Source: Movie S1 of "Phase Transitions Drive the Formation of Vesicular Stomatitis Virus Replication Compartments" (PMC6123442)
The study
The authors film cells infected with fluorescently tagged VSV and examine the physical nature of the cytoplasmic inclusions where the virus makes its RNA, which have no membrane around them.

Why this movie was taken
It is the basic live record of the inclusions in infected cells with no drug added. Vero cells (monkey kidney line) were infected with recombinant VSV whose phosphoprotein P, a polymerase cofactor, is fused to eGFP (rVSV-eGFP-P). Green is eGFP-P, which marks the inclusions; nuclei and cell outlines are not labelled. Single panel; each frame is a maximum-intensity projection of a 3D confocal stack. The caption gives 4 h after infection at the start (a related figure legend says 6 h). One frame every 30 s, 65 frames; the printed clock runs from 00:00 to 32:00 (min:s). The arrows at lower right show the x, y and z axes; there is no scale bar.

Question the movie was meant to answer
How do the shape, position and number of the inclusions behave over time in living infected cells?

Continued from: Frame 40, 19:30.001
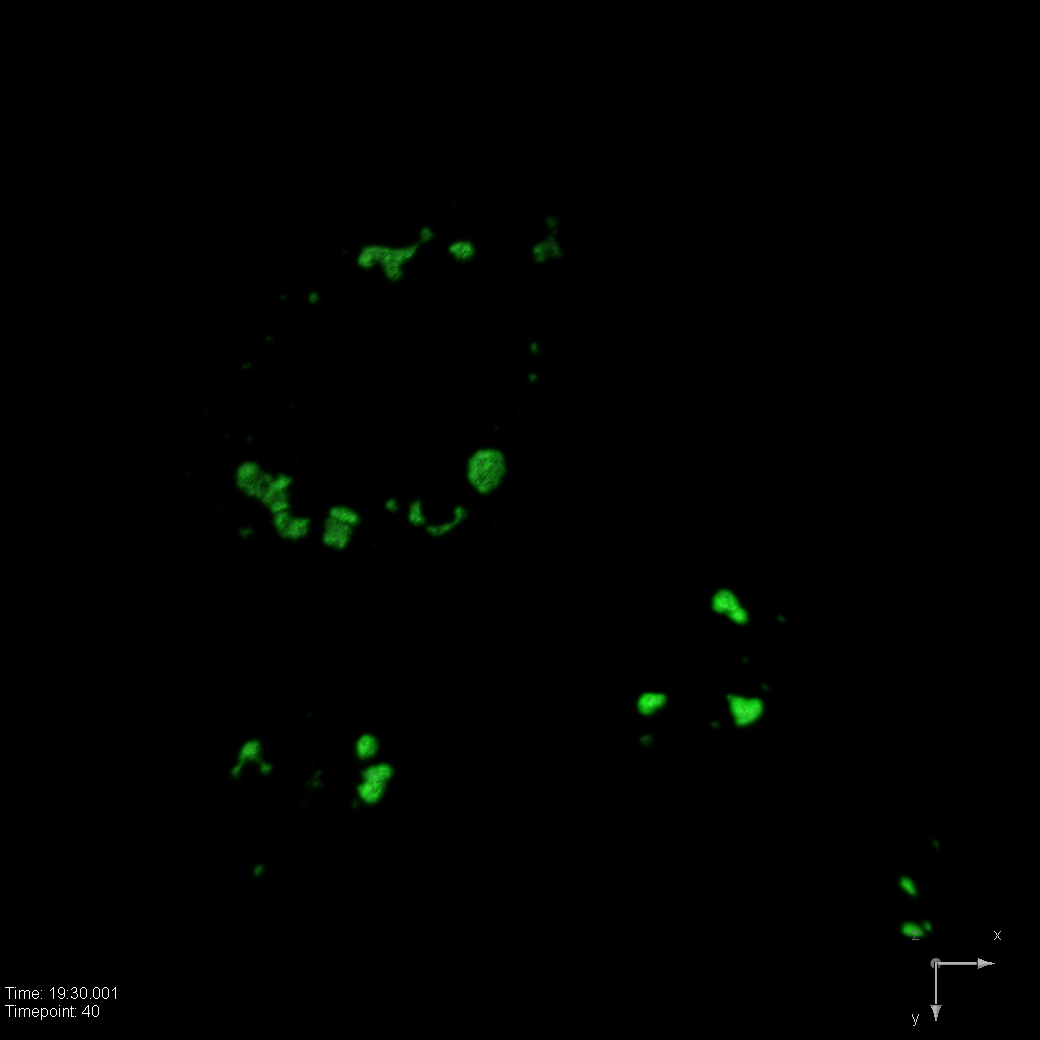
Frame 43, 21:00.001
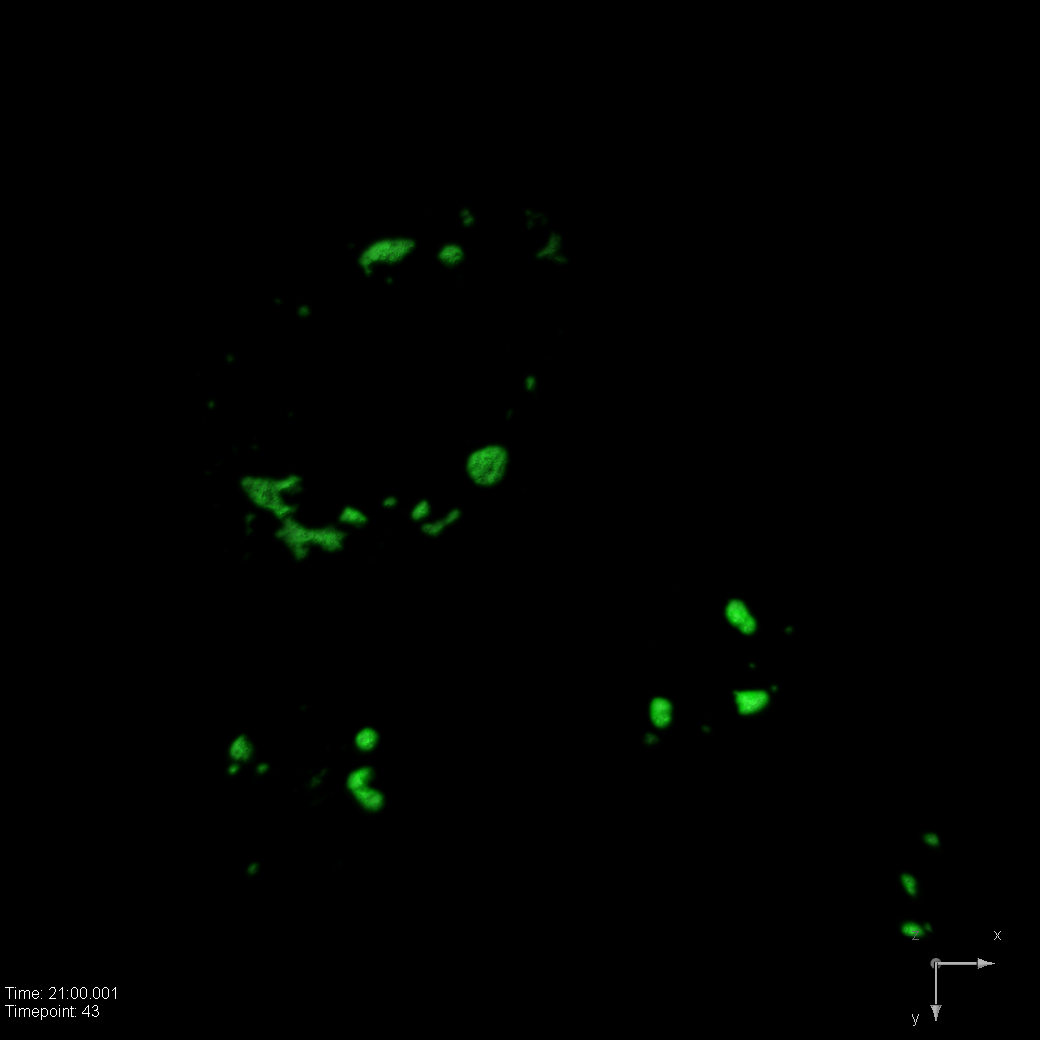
The sprawling cell passes inclusion material from one body to another within 90 seconds, showing fission and probable fusion of the same material. The notched inclusion opens into a hook by 20:00, then separates into two. Its larger piece meets the lower end of the lobed chain by 20:30, and by 21:00 they form one branched body, while the smaller piece stays apart as an oval. The chain meanwhile thins to near separation at its middle. Overlap in depth could still mimic the joining.

Across the dark area, the branched bar loses its knob by 20:00, pulls in its side branch and becomes a smooth, elongated body, as surface tension predicts. The broken hook's pieces shorten and thicken, so whatever held them curved has probably eased.

In the group below, the arch's beading is now borne out: both feet separate as puncta by 20:30 and its top gathers into a compact body. The two-lobed neighbour remains connected but bends into a crescent. In the compact group, the waisted inclusion becomes smoother, another sign of slower relaxation there.

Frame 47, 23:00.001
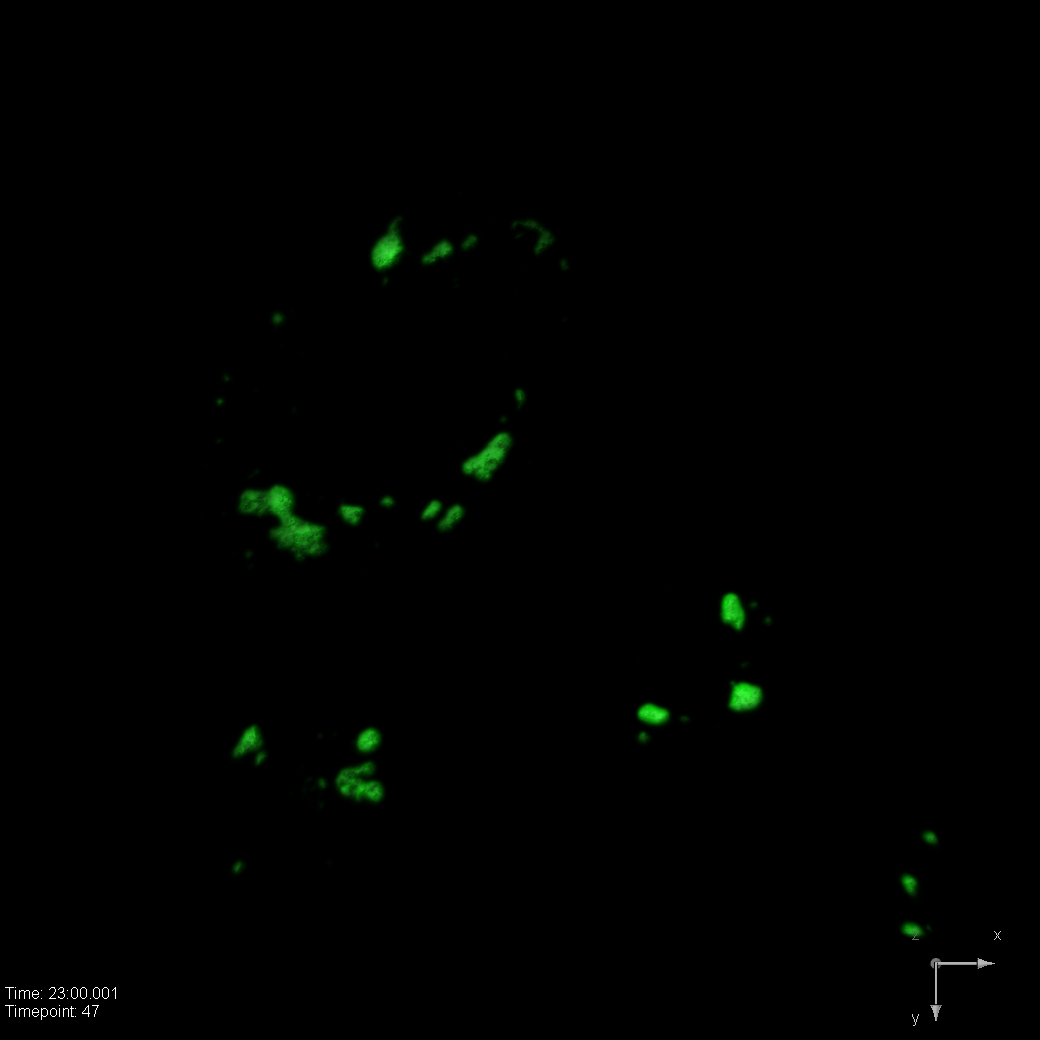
In the sprawling cell, deformation and relaxation again run side by side, so the inclusions stay soft but never settle. The oval that had recovered its shape is drawn out steadily from 21:30 and is a bar with a lobed end by 23:00, another reversal of its rounding. Just beside it, the broken hook's thin piece shortens and thickens into a rod. It lies parallel to its former partner without merging, perhaps because they are not truly in contact. Across the dark area, the elongated body gathers into a brighter, compact oval with a thin tail, suggesting most of its material retracts while one end is still held.

The chain's near-separated middle persists as a neck while its contents collect into rounder lobes, so no fission follows.

In the group below, the crescent becomes a gapped, multi-lobed body, and the former arch's compact piece appears to take back one shed punctum. In the compact group, an upright oval passes through a rounder shape and flattens crosswise by 22:30, by deformation or tumbling.

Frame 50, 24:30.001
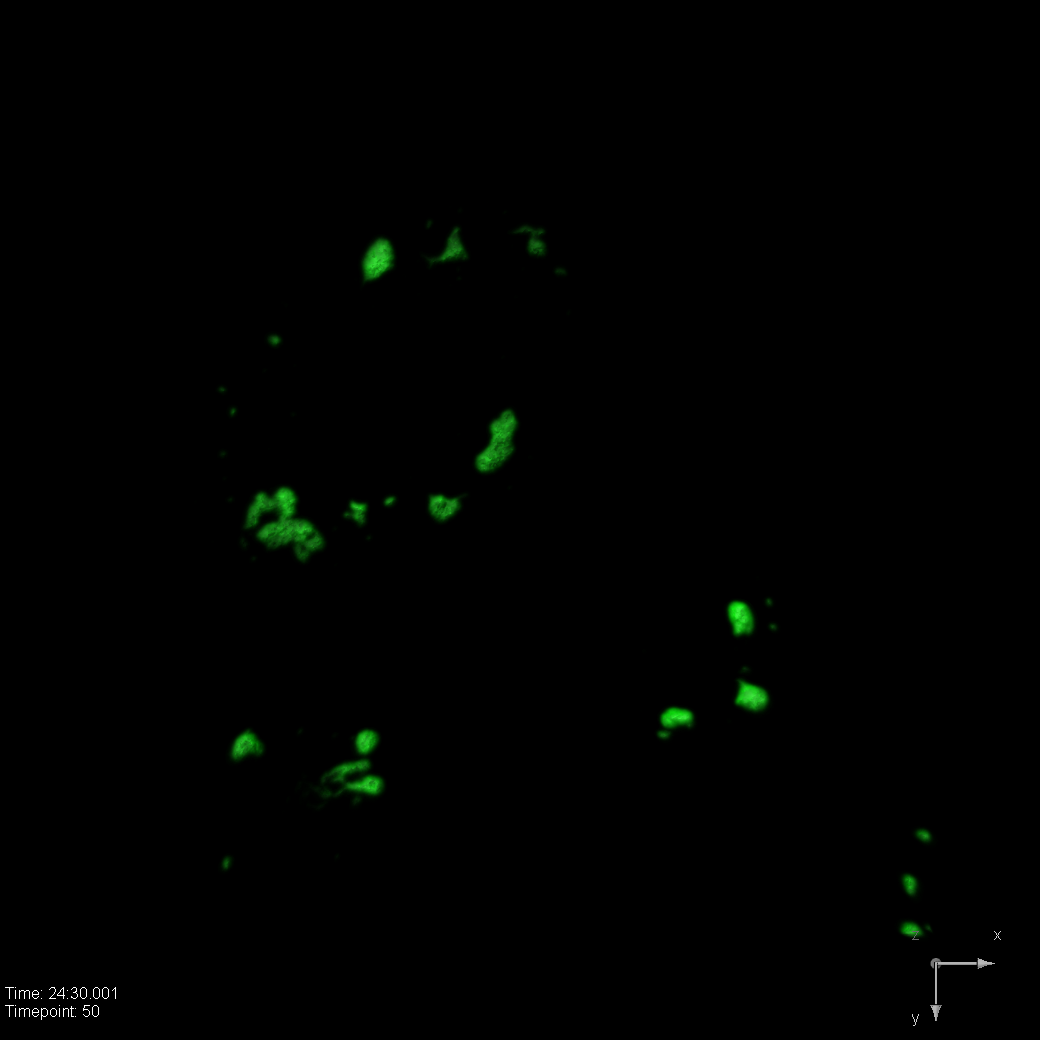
The sprawling cell reunites material it had earlier torn apart, the clearest sign yet that fission here is reversible. The broken hook's two rods turn and close in by 23:30, share a lobed outline by 24:00 and are one compact body by 24:30. Rounding together soon after contact favours true fusion over overlap in depth, so their earlier separation reflected lack of contact rather than inability to merge. The bar beside them straightens, then gains a knob as the punctum at its tip disappears, probably by absorption.

Across the dark area, the tailed oval becomes smooth, probably by retracting most of its tail; a speck left behind at 24:00 suggests that the tip broke off. Its two small neighbours join into a strand that gathers into a triangle with drawn-out corners, so pulling continues there.

The lobed chain opens gaps, and in the group below the gapped body is drawn into near-parallel streaks with faint trailing threads, while another inclusion appears to absorb its satellite. The compact group mostly keeps its shapes.

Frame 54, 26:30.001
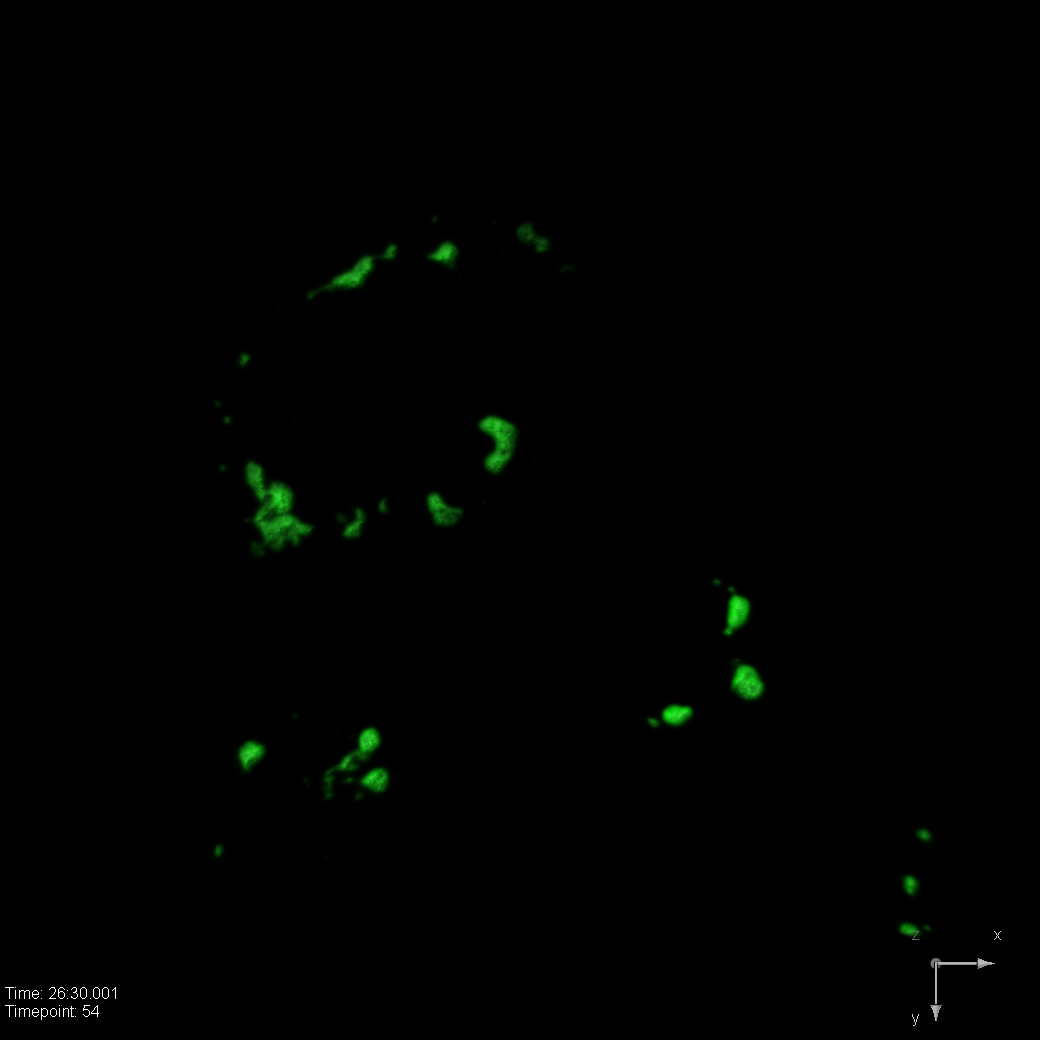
Inclusions around the nucleus-like dark area stretch and bend, probably under cellular forces, and the material yields without losing cohesion. The smooth oval at its far edge narrows to a bar by 25:30 and by 26:30 is a spindle with a fine tail at one end and a knob on a thin neck at the other. It elongates along the dark area's rim, so pulling or flow there, perhaps along cytoskeleton, is likely. Its triangular neighbour meanwhile draws in its corners and becomes compact.

The bar curls steadily into a C, and the body formed from the hook's two rods bends into an L. That body does not come apart again, which strengthens the case for fusion. The lobed chain closes its larger gaps, then extends a new lobe on a narrow neck.

In the group below, one streak gathers into a rounded body while the other appears to join the round inclusion above it and beads along its length, like an unstable liquid thread. The compact group changes little, apart from a small bud on one inclusion.

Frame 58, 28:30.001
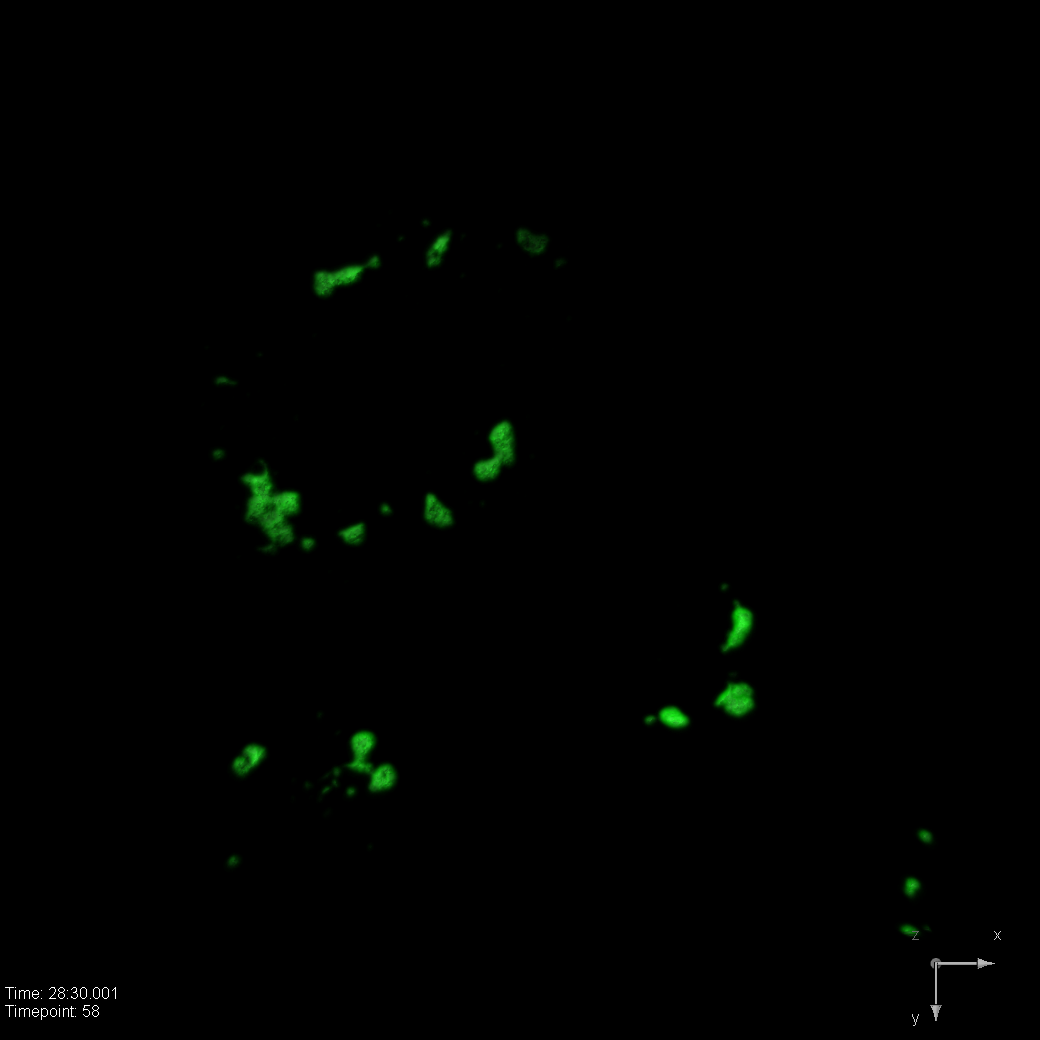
The sprawling cell draws an inclusion close to fission, then the connection recovers, so a thin neck does not commit the material to dividing. The C-shaped body thickens at 27:00, narrows to a fine bridge by 27:30, and has a broader waist again by 28:30. Material flowing back as pulling eased is likely, though rotation could widen the apparent neck. Nearby, the L-shaped body fills its bend to become a wedge, still undivided.

At the nucleus-like area's far edge, the spindle's fine tail retracts into a thick, blunt end, as surface tension predicts, while the opposite knob stays tethered. The lobed chain's pointed arm leaves a separate punctum by 27:30.

In the group below, the beaded streak resolves into a short stem and scattered puncta, supporting thread break-up; the stem's foot nears the lower round body, but fusion is unproven. An isolated inclusion there develops a dark gap. In the compact group, the small bud becomes a tapered end as its parent curves, and a neighbour turns lobed, so these inclusions also deform, though less.

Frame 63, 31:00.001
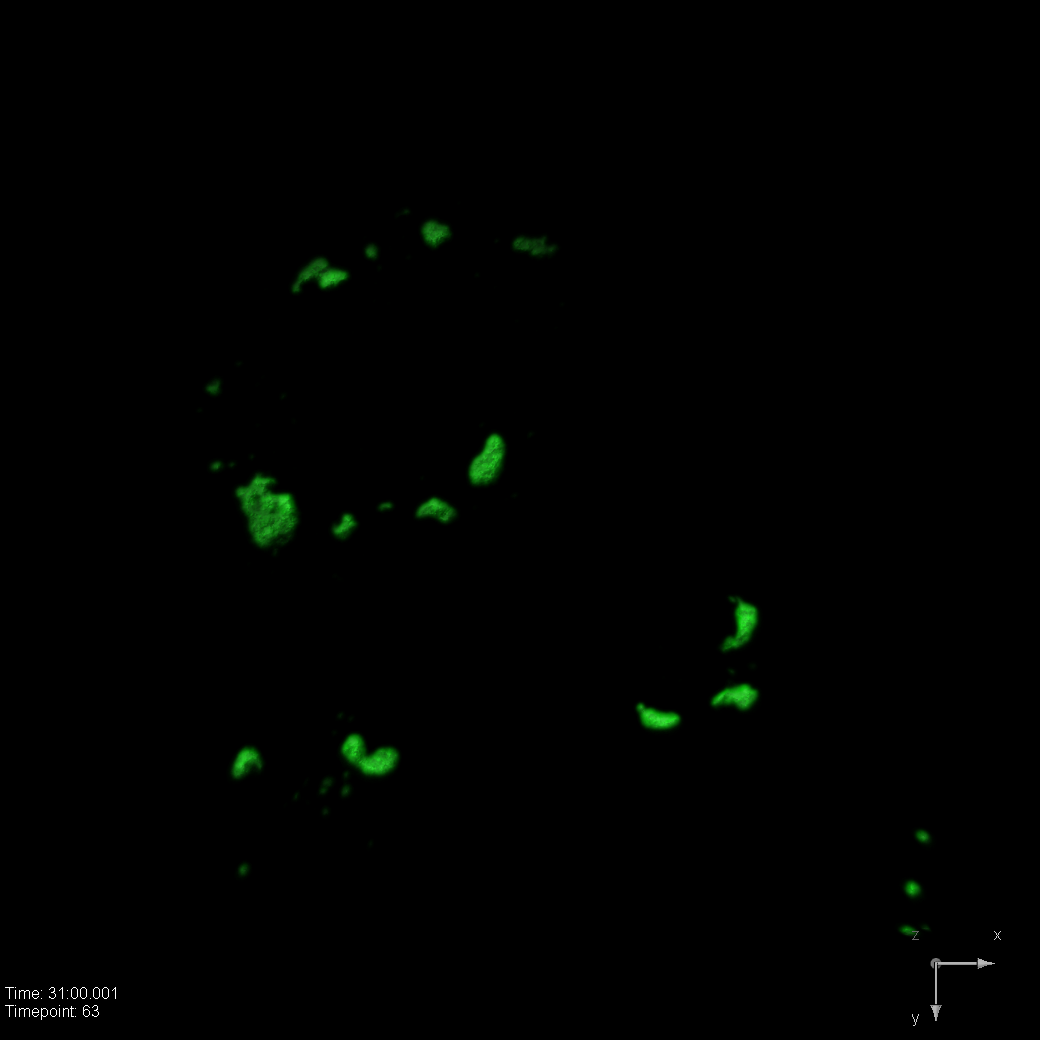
In the sprawling cell two bodies close the necks and notches that had opened in them, as surface tension predicts. The C-shaped body's waist broadens by 29:00 and is gone by 30:00, leaving a smooth oval, so its near-fission at 27:30 was fully reversed. The lobed chain reaches the punctum beside its lower end by 29:00, probably absorbs it, and draws in its lobes to form one broad mass by 31:00. Nearby, the wedge stays in one piece but bends into an arch. At the nucleus-like area's far edge, the tethered knob is already detached by 29:00 and stays apart, and its parent becomes forked by 31:00, so stretching continues locally.

In the group below, the stem's foot forms a bridge to the lower round body by 29:00; that body then widens as the stem disappears, favouring fusion with transfer of material. A narrow seam still separates the two lobes. The gapped inclusion opens into a hook.

The compact group deforms more than before: one inclusion joins its satellite by 29:00, which remains as a knob, while its lobed neighbour flattens into a wedge.

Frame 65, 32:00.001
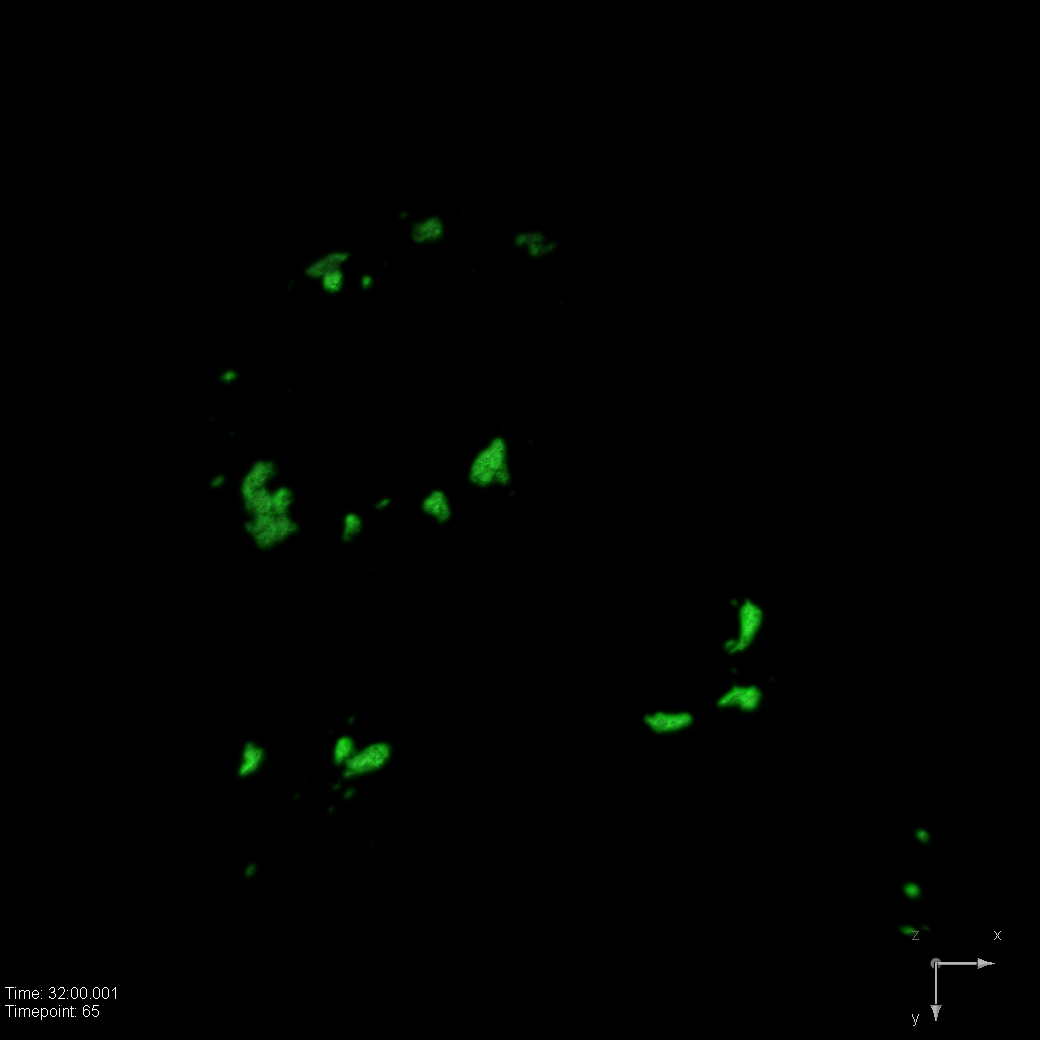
The sprawling cell deforms the two bodies that had just smoothed out, so that relaxation too was temporary. The broad mass opens a deep side cleft and regains lobes, while the smooth oval spreads into a notched triangle. Their neighbour, the arch, instead gathers into a compact body. At the nucleus-like area's far edge, one arm of the forked inclusion rounds into a lobe that stays attached.

In the group below, the seam between the touching lobes deepens; they may be separating, or may never have fully merged. The hook beside them fills its gap. In the compact group, the satellite's knob largely blends into its parent, supporting fusion.

Over 32 min, inclusions stay in broadly the same regions while their shapes change through reversible splitting and joining. Number shows no steady trend in the sprawling cell, which begins and ends with about 11 visible bodies and puncta, whereas the compact group's four main inclusions become three. This favours a cohesive, liquid-like material deformed by cellular forces, probably from cytoskeleton or organelles. The movie alone cannot identify those forces or measure molecular exchange inside inclusions.

